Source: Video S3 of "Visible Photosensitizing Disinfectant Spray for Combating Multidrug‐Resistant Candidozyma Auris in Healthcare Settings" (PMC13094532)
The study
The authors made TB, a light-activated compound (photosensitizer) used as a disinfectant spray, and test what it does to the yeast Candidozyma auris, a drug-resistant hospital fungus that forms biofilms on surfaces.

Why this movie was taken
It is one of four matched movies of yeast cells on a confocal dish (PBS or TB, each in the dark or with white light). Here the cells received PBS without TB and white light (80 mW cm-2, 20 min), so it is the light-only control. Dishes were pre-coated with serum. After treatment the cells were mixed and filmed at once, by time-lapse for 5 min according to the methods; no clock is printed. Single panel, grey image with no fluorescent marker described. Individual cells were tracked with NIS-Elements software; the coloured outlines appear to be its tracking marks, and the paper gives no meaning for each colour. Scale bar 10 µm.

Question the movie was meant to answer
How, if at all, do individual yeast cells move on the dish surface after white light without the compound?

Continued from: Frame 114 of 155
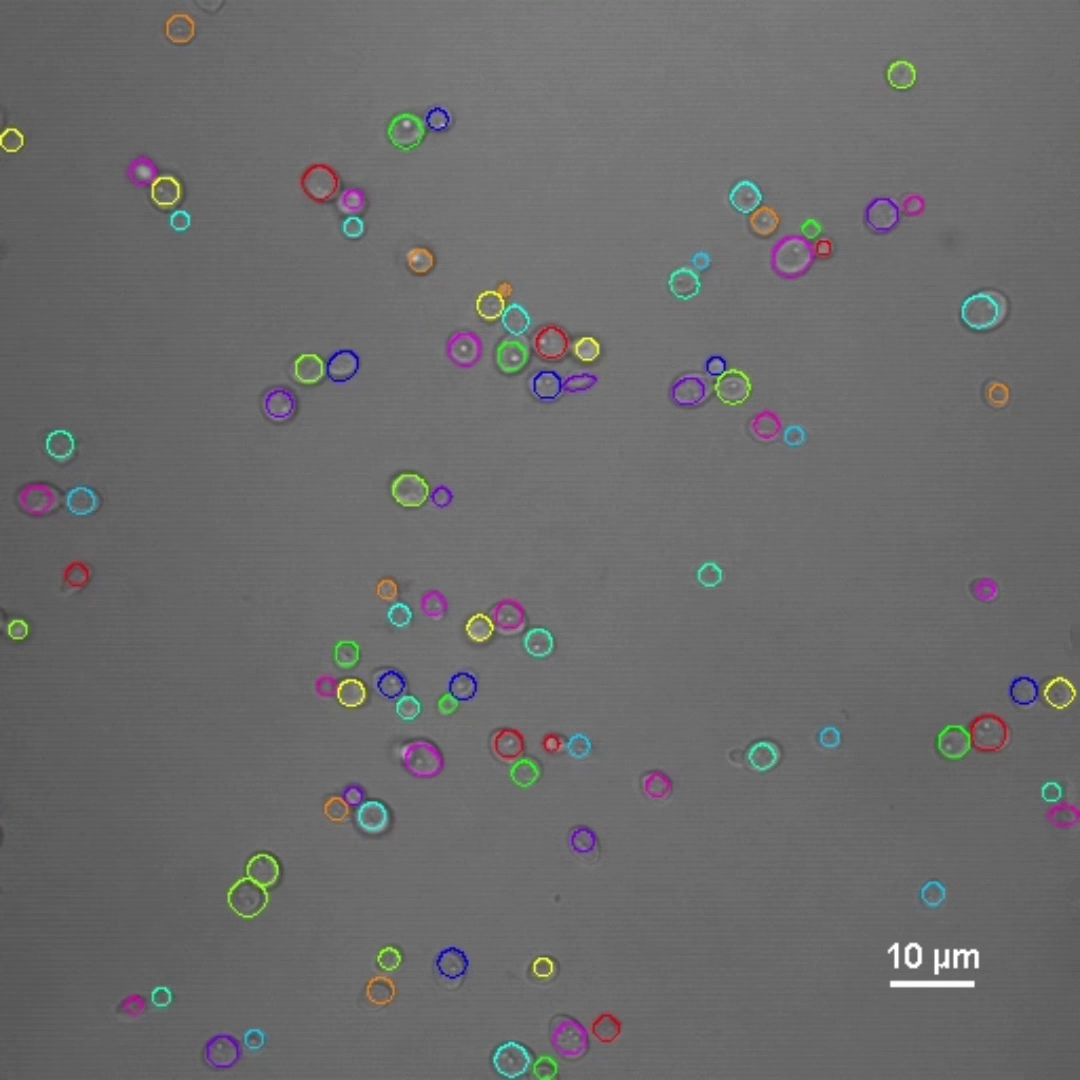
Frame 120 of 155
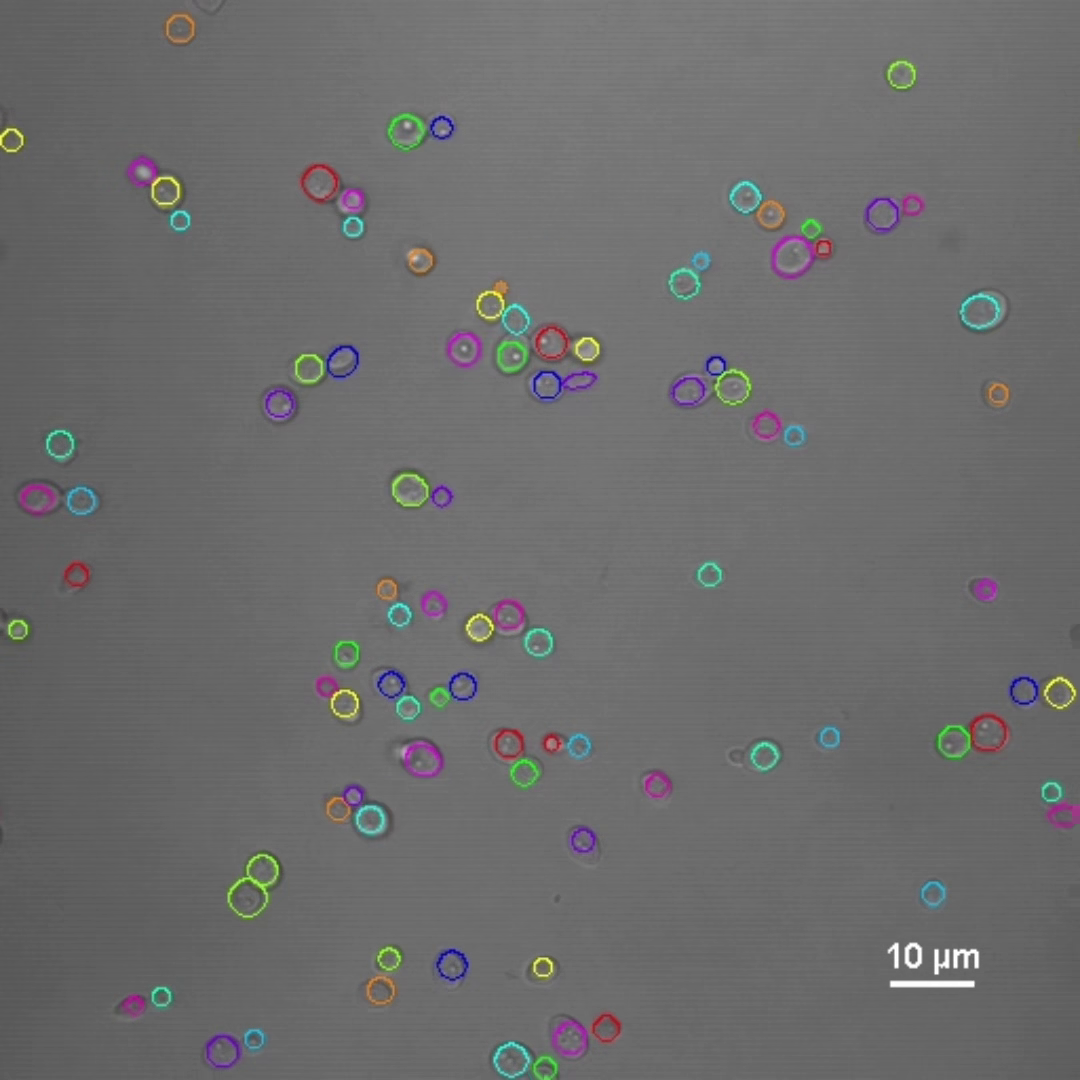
The yeasts' tethers still allow swinging but not travel, and the four largest swings each displace a cell in a different direction, so a shared flow is a poor explanation. In the left-central cluster, the mid-sized cell turns about 1.6 µm (some 30°) around its small neighbour in one step, at nearly unchanged spacing. The small cell stays still, which again makes it the likely anchor: its wall is probably better bonded to the serum coat than that of its bigger partner.

The small partner of the mid-sized cell below centre swings about 1.4 µm clockwise in two steps, and the large top cell's partner swings about 1.1 µm clockwise near the end. Both largely undo their last counterclockwise swings, as expected if thermal jostling turns them about a bud neck or adhesin contact. The smaller cell of the upper-right pair turns about 1 µm further counterclockwise, continuing its return, so this pair has formed no new bond that stops it turning.

Isolated cells barely move and no tracked cell detaches, so attachment still appears intact after light alone.

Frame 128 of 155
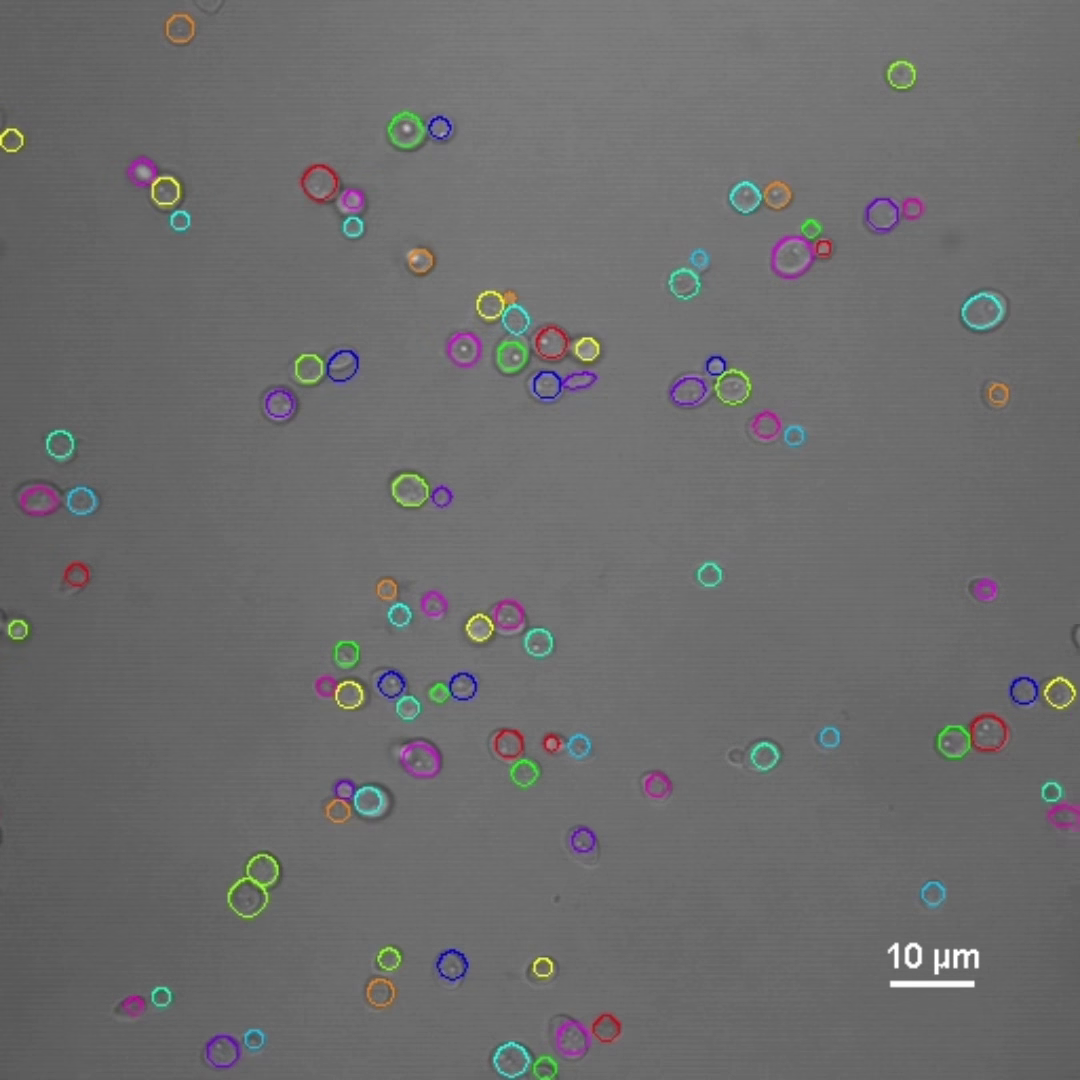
The lower triplet again turns as one unit, now more widely and counterclockwise. Both small cells and the larger cell keep their mutual spacing while the group rotates about 35° in two steps. One small cell stays put, the other moves about 1.4 µm and the largest about 2.3 µm. The three are probably stiffly linked by bud necks or wall contacts, with only the stationary cell firmly bonded to the serum coat.

The smaller cell of the upper-right pair also turns about 2.4 µm around its fixed partner in two steps. The smallest cell of the central cluster swings about 1.7 µm back toward the second neighbour, so leaving it was not final.

Several movers share a direction, but this last one opposes them, and isolated cells barely shift, so thermal pivoting still fits better than flow. No tracked cell detaches.

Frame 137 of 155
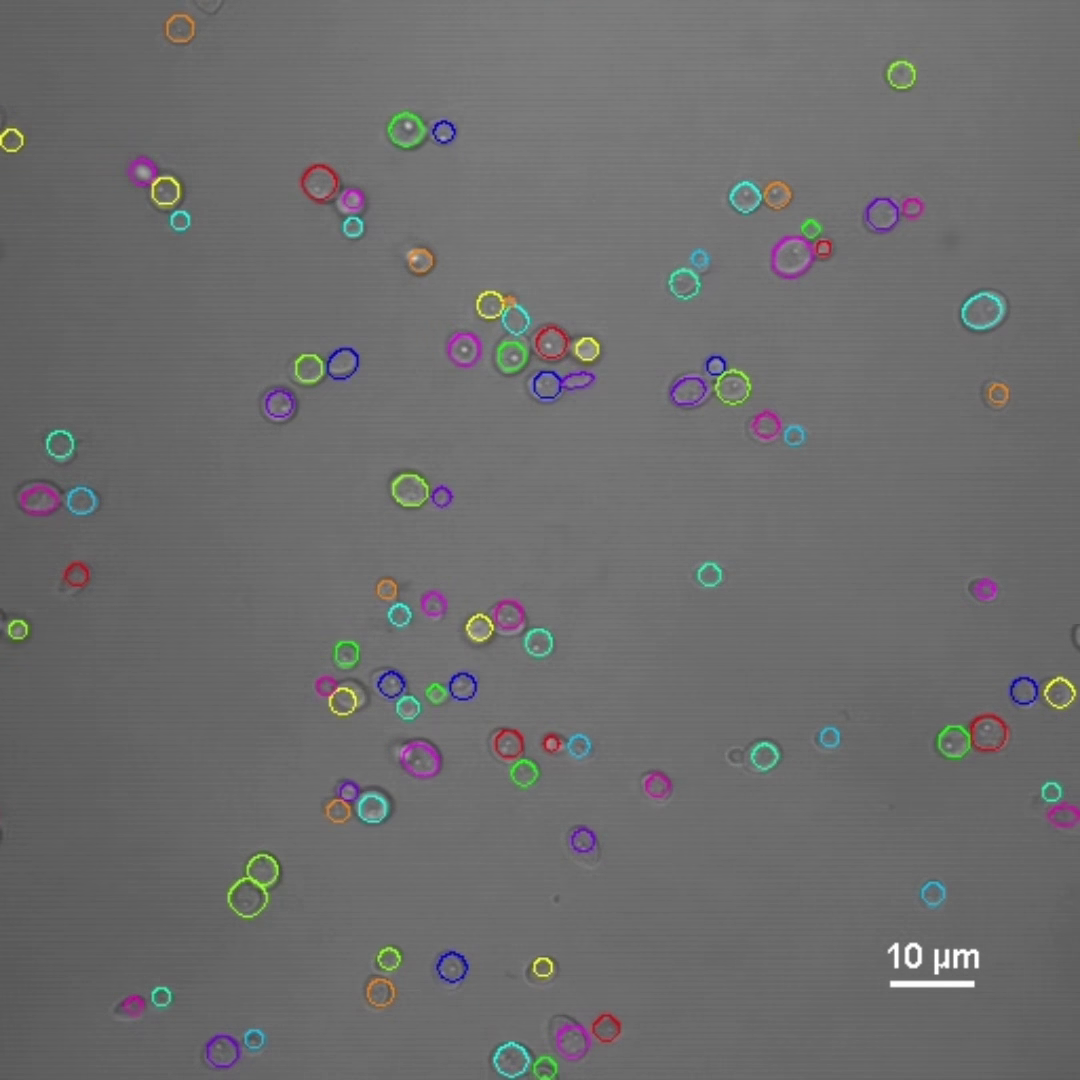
The yeasts have a quieter interval, and the lower triplet again moves as one body. Its largest cell moves about 0.9 µm and one small cell about 0.5 µm, both turning 10–13° clockwise around the other small cell, which stays still, in the last step. The spacings hold within about 0.2 µm, so stiff links between the cells and a single firm contact with the serum coat remain likely.

The large top cell's partner swings about 0.8 µm counterclockwise, then about 1.3 µm back past its start, again as thermal pivoting would produce.

In the left-central cluster, the mid-sized cell's outline slides about 1 µm clockwise around its small anchor while most of its body stays behind, so I do not count this as a full swing yet.

The other usual movers nearly pause, which random jostling allows. Isolated cells hold their places and none detaches, so attachment still appears intact after light alone.

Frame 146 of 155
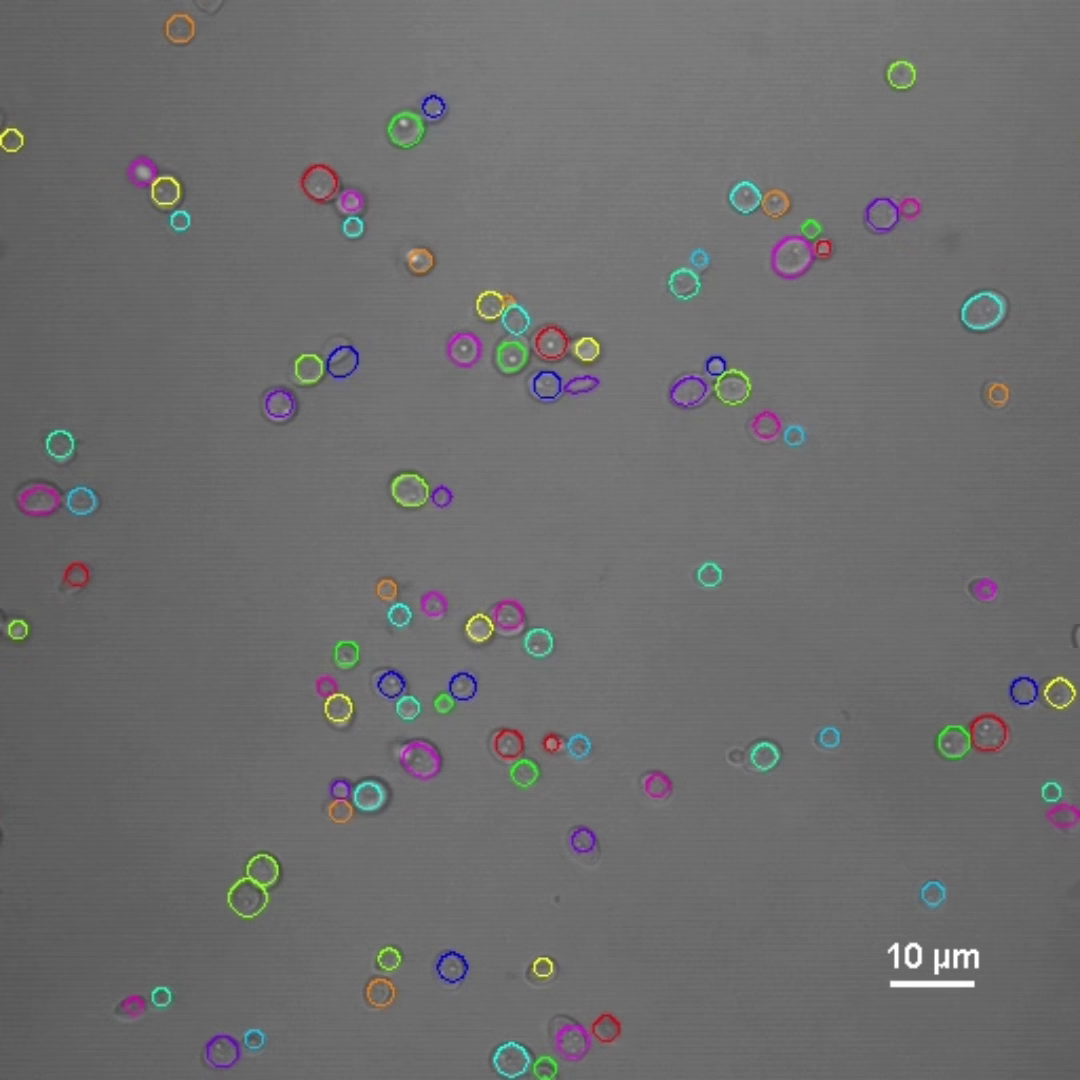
The yeasts leave their quiet interval and pivot again, still held in place. The lower triplet turns back about 20–30° counterclockwise in one step, keeping its spacings within about 0.3 µm: its largest cell moves about 1.5 µm and one small cell 0.9 µm, while the other small cell barely shifts. Another shared turn, reversing the last one, strengthens the idea of a stiff group on one firm contact with the serum coat.

In the left-central cluster, the mid-sized cell's body now swings roughly 2 µm clockwise around its small anchor and fills the outline that had moved ahead of it, so the shift of that outline did signal a real turn.

The large top cell's partner swings about 3.3 µm (some 45°) in two steps, and the small partner of the mid-sized cell below centre moves 1.5 µm. The displacements point different ways, as expected for thermal pivoting. Isolated cells hold and none detaches, so light alone still shows no visible loss of attachment.

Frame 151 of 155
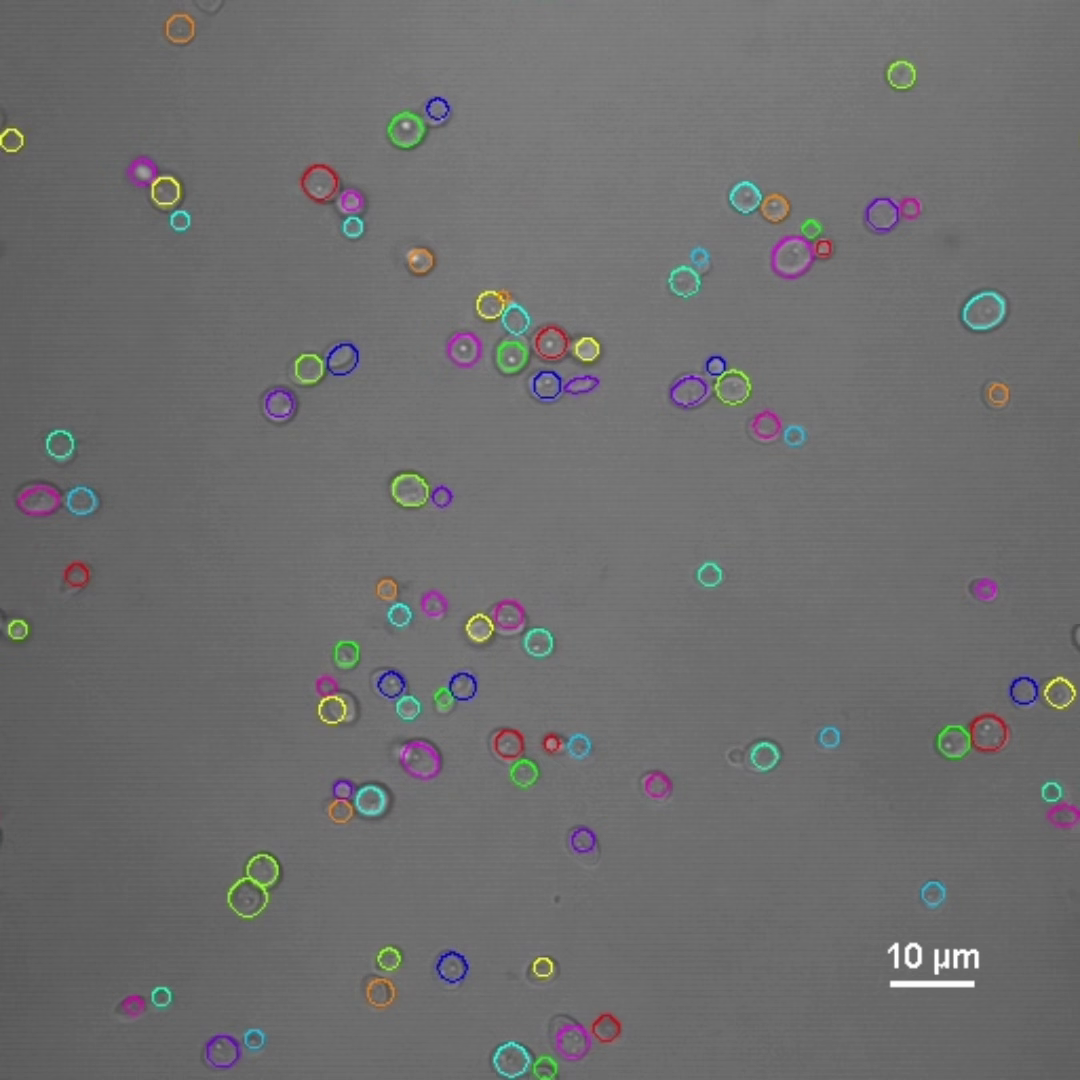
The linked yeasts make only a small round of turns, and the lower triplet again behaves as one stiff body. Its largest cell moves about 0.6 µm and one small cell about 0.4 µm, both turning roughly 9° clockwise around the nearly still small cell. Nearly unchanged spacings further support stiff links and one main hold on the serum coat.

The smallest cell of the central cluster moves about 0.7 µm counterclockwise around its partner, away from the second neighbour, so their renewed closeness again formed no lasting bond. The partners of the large top cell and the mid-sized cell below centre shift about 0.6 µm in nearly opposite directions, as thermal pivoting allows.

The left-central mid-sized cell's outline again separates from its body, so I count no swing there.

Isolated cells hold and none detaches. Adhesion thus appears to survive light alone, although only the matched dark movie can show whether light changes this mobility.

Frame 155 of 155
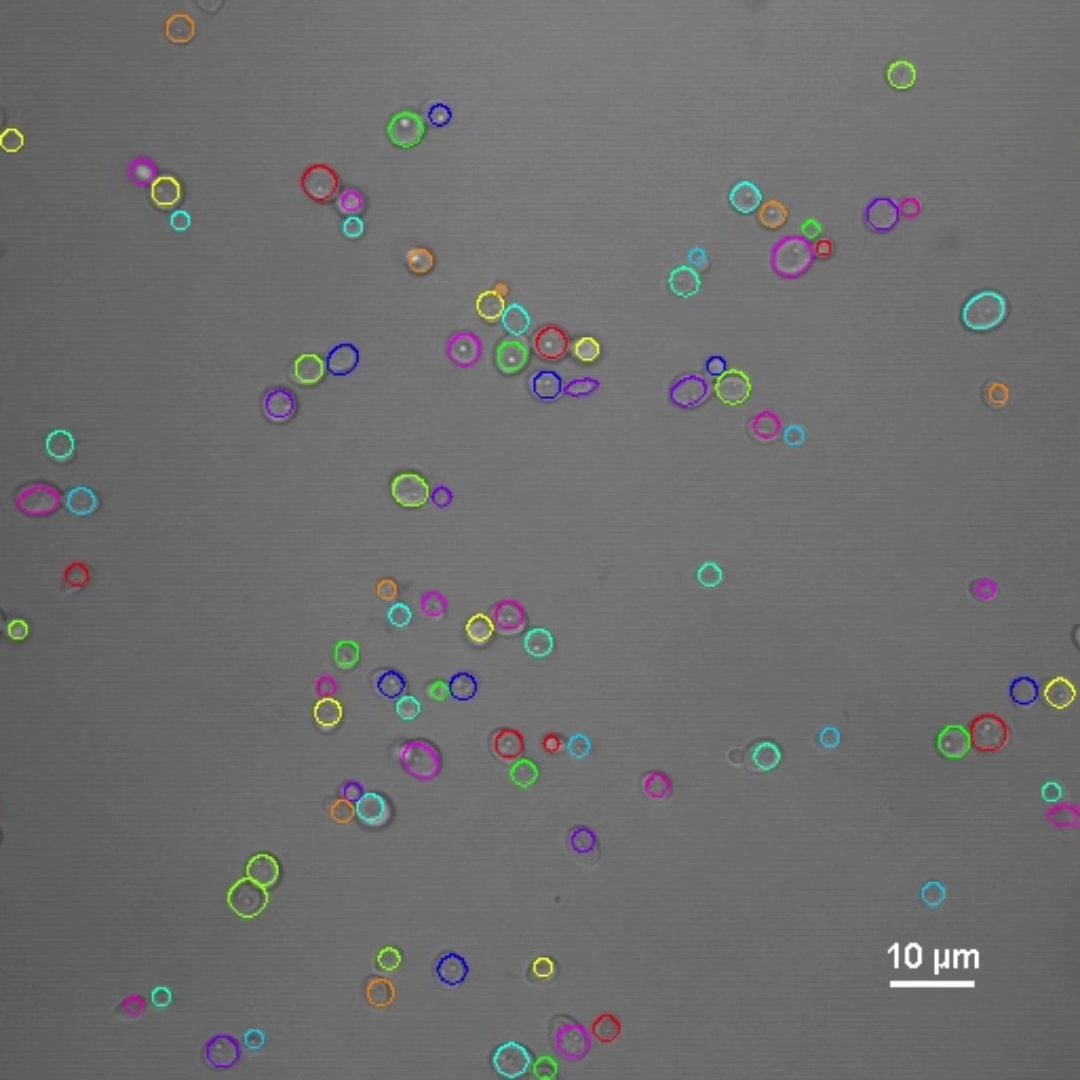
The yeasts end the movie as they began it, held to the dish but turning on their links. In a single step, the partners of the large top cell, the upper-right pair and the mid-sized cell below centre swing 0.7–1.1 µm. The central cluster's smallest cell turns counterclockwise by about 0.9 µm, farther from its second neighbour. These displacements still point different ways, as expected for thermal pivoting.

The lower triplet turns roughly 15–25° clockwise around the same still small cell; its largest cell's outline lags its body, so the apparent loss of spacing does not refute stiff links.

The left-central mid-sized cell's body swings about 1.5 µm further clockwise around its small anchor into the waiting outline, so the mismatch I noted last time preceded a real turn.

Isolated cells hold and no tracked cell detaches. Light alone thus leaves attachment, probably adhesin-based, visibly intact for this period, but motion here reports bonding and Brownian forces, not viability; the matched dark and TB movies must show any treatment effect.

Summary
C. auris* has no motility machinery, so a yeast can move only passively, against whatever bonds hold its wall. Here most cells stay held, probably by adhesins binding the serum coat, while some turn about a neighbour or a local contact, probably through Brownian jostling. If five minutes span the movie evenly, frame 38 is about 1.2 min, frame 81 about 2.6 min and frame 120 about 3.9 min. By frame 38, the large top cell's partner has swung about 80°; it then works back most of the way by frame 155. The central cluster's smallest cell swings across its partner by frame 81 and returns by frame 120. The partner of the mid-sized cell below centre makes a net half-turn by frame 120. In at least two of these pairs the larger cell turns with its partner, so mother and bud rotate as one body on a small surface contact. A lower triplet also turns repeatedly as a group around one still cell. The left-central mid-sized cell swings furthest around its small anchor between frames 120 and 155. Isolated cells stay in place, no tracked cell detaches, and over the whole movie the movers' directions are unrelated to each other, which argues against flow.

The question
After light alone, individual yeasts do not travel across the dish. Isolated cells remain within a fraction of a micrometre, while a minority of paired or clustered cells swing several micrometres, often reversing. Frames 1, 38, 81, 120 and 155 show this together. The movie answers the descriptive question clearly, although only about 36 distinct images, roughly 8 s apart, and outlines that lag the cell bodies limit exact speeds and path lengths. The matched dark PBS movie looks the same: 13 of 96 tracked outlines move more than 1 µm there against 17 of 99 here, with a median net shift of about 0.1 µm in both. So light alone causes no visible change in mobility, with one field compared per condition. No shear tests bond strength, adhesins were not imaged, and motion does not report viability.

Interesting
1. The large top cell's bright granule turns in step with its partner throughout (correlation of the two angles about 0.97), and a fainter granule in the central cluster's mid-sized cell does the same with the smallest cell (about 0.87 from frame 17). Mother and bud therefore probably turn as one rigid body, with the mother spinning on a small patch of wall. Confidence is good for the top pair, moderate for the other. Tracking wall-bound beads would test it, and adhesin mutants (*scf1*, *als4112*) would test the contact.

2. The partner below centre makes a net turn of roughly 180° (frames 1–120), whereas others return. The edge of the larger cell that shows outside its outline stays roughly opposite the partner for most of the turn, so here too the mother probably spins with a rigid bud. The turn is clear, the mechanism less so. Calcofluor staining of bud scars and septa, filmed faster, would settle it.

3. A small untracked body beside the oval cell right of centre is faint from about frame 18 and becomes a clear ring by about frame 100. It is therefore probably a bud or linked cell slowly tipping or settling into focus, not a sudden arrival or growth. Its gradual appearance is clear, its origin unknown. Z-stacks would distinguish these.

